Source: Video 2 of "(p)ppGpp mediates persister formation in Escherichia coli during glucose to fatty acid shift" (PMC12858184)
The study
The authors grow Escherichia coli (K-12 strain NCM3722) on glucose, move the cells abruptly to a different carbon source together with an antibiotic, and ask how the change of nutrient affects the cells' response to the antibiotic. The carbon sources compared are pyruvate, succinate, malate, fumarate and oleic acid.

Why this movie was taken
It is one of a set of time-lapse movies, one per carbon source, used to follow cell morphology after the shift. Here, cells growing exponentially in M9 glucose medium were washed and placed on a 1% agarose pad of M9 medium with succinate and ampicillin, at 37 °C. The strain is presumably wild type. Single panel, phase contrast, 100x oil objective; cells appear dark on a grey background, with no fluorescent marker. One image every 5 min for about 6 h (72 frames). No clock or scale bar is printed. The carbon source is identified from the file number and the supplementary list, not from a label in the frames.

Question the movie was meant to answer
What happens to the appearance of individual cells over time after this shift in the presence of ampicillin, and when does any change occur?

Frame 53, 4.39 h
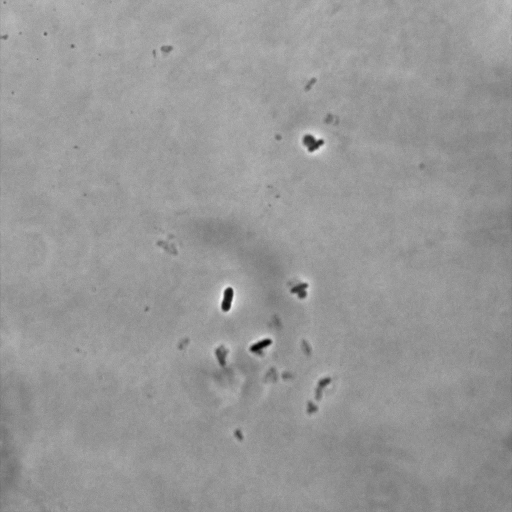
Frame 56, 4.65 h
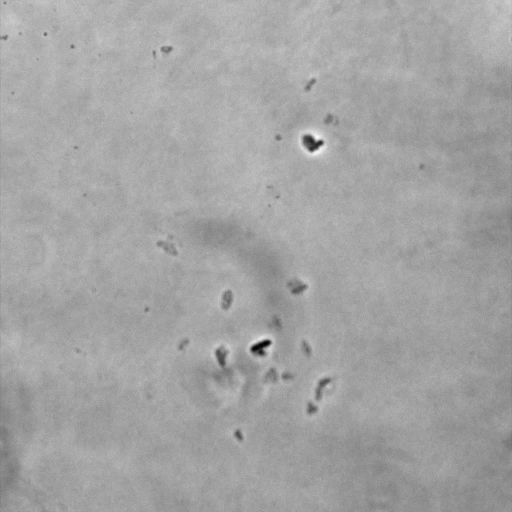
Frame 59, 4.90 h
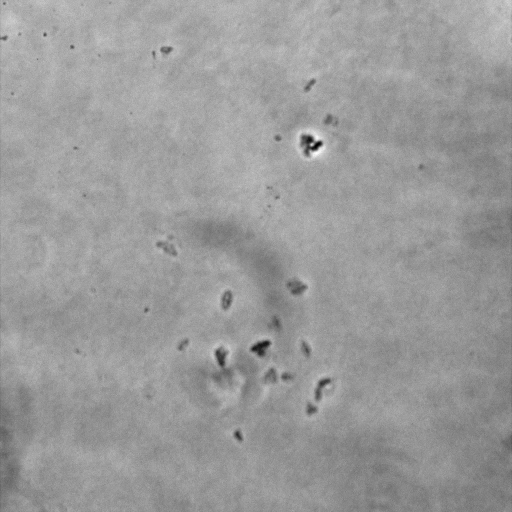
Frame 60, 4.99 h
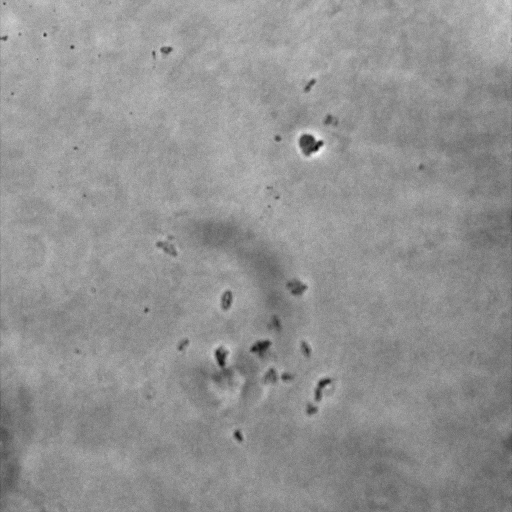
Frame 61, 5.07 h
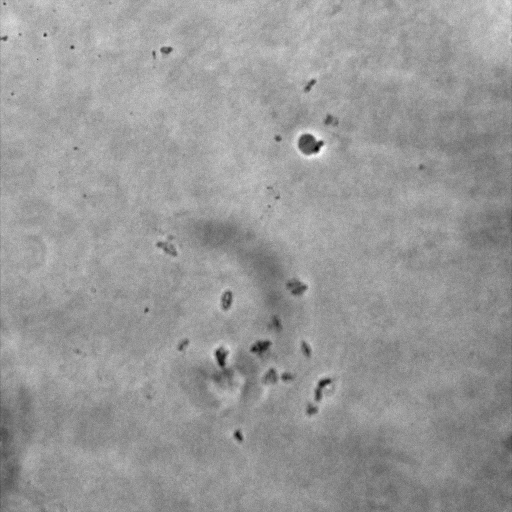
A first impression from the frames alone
A breached cell goes from lobed to clumped to one smooth sphere, survives about an hour without osmotic protection, then bursts and leaves a dark knob. Seen: a large side lobe appears by 4.23 h. Several dark clumps with light gaps show at 4.90 h, become one smooth body by 4.99 h, and a round, lighter, larger body with a small very dark knob follows at 5.07-5.24 h. The sphere is gone at 5.32 h but the knob remains. Inference: the clumps were connected lobes or reversible folds of membrane-bound protoplasm, and the inner membrane stayed sealed. Swelling while lightening fits dilution by water entry. Standard M9 is not strongly osmoprotective, so an hour of survival suggests lowered turgor, load-bearing outer membrane or constraint by the agarose. The transient clumped stage just before smoothing is the least explained part.

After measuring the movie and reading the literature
Ampicillin-damaged bacterium balloons into pale sphere, then bursts
One E. coli cell breached by ampicillin (1 of 6 lobed cells followed in its movie) lasted about an hour as a lobed, briefly clumped body, filled out within five minutes into a paler smooth ball and vanished, which looks like a slow version of known antibiotic-induced bursting.

Untested first: these movies have no dye, compartment marker, z-stack or osmolarity change, so every statement about membranes is inference.

What is seen is one cell. On succinate with ampicillin, the lower rod of the upper group is intact to 4.14 h, lobed at 4.23 h, clumped with light gaps at 4.82-4.90 h, smooth at 4.99 h, a sphere by 5.24 h and gone at 5.32 h. It is 1 of 6 lobed or lumpy cells followed in the movie; the other five became ghosts without a visible sphere (13 and the supplied sheets).

The display is rescaled as cells die, so I corrected contrast with dead ghosts. From frame 53 body darkness then falls from 111 to 42 units as the outline grows from 255 to 417 px. Internal texture doubles gradually and drops in one frame; 293 of 307 px of the smooth body lie within the hull of the clumps. Ghosts look unchanged, so frame-wide focus change is unlikely. The 'very dark knob' is the rod's stub, lighter than the intact rod; rescaling blackens it.

Some measurements fit less well. The lobe first shrinks and darkens (frames 51-53), area dips at frame 62, and the signal drops about 15% at lobe formation and 8% at clump onset, so partial leakage is possible. Still, about 72% of the rod's signal remains until it falls about fourfold in one frame, which favours an enclosed, swelling body that ruptures.

The full sequence repeats in 0 of 4 other movies. In fumarate, 1 of 10 breached cells followed went from lobed to smooth sphere in one frame with signal nearly conserved, but then became smaller and darker for over two hours, unlike the target, before going pale, larger and vanishing. Another fumarate cell clumped and became a ghost, so of 2 clumped cells 1 smoothed. Surviving an hour is not exceptional: the adjacent succinate cell lasted about 75 min as a dark lump, and 5 of 6 fumarate cells in a check persisted about 2 h beside a pale compartment, possibly an enlarged periplasm.

The source paper reports only lysis by 'sudden disruptions in cell outlines'; Figure 1D shows no succinate cell. The nearest paper, PMC8372035, describes bulging, swelling and rupture, with lifetimes of about 3 min in LB and tens of minutes with sorbitol; long-lived L-form-like cells in ampicillin and M9 are also known. What remains is one slow case with a clumped-then-smooth step of unknown cause. Two-compartment labels at seconds resolution would decide.

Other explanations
- Focus or z-tilt artefact producing the clumps: about 10%. Single plane, untested for this cell; against it, ghosts are unchanged and texture builds up over frames 56-59.
- Display rescaling: rejected for the lightening, accepted for the knob's apparent blackness.
- Cell already open at 4.23 h, debris rearranging: about 10%. For: the 15% and 8% signal drops. Against: most signal persists about an hour and then falls about fourfold in one frame.
- Several separate blebs that fuse, instead of folds of one lobe: not separable. A clumped Video 4 cell (frames 29-38) became a ghost without a sphere, so of 2 clumped cells 1 smoothed.
- Agarose confinement delaying rupture: untested.

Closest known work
- Nearest: PMC8372035 (opened, passages). Same: beta-lactam bulge, swelling over minutes and rupture in single E. coli, also with ampicillin. Differs: LB and cephalexin; bulge lifetime about 3 min, tens of minutes with sorbitol. Left as new: one cell lasting about 60 min in M9 succinate, with a clumped-then-smooth step not found in the passages read.
- PMC12074638 (opened, passages): L-form-like rounding, blebbing and radical deformation of E. coli in ampicillin, including M9 and non-survivors. Differs: microfluidics, focus on survivors, no smoothing-then-burst described in the passages read.
- PMC7264237 (opened, passages): enlarged Lelliottia spheroplasts with a large periplasmic space because the outer membrane grows faster. Same: possible identity of the pale compartment in Videos 1 and 4. Differs: species and medium.
- PMC8853513 (opened, passages): spheroplasts held by the outer membrane in Enterobacter; E. coli lyses under meropenem there.
- PMC10469335 (abstract only, not opened): outer membrane is load-bearing.

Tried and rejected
- Raw intensities: gain doubles between frames 54 and 64; replaced by ghost-normalised values.
- Left debris dot as contrast reference: its own contrast rises earlier, so not used.
- Apparent loss of the Video 4 sphere at frame 42: a field shift; real loss at 68.
- Some crops of other cells missed their target and were discarded.
- Matching the Video 4 pale compartment to the later sphere, to tell inner- from outer-membrane failure: outline too faint.
- Automatic count of dark bodies in Videos 1 and 4 (8 and 16 at frames 45 and 73): threshold objects, identity not checked, so not used as a survival count.
- Literature searches for the clumped-to-smooth step gave no match; titles and abstracts only, so weak evidence of absence.

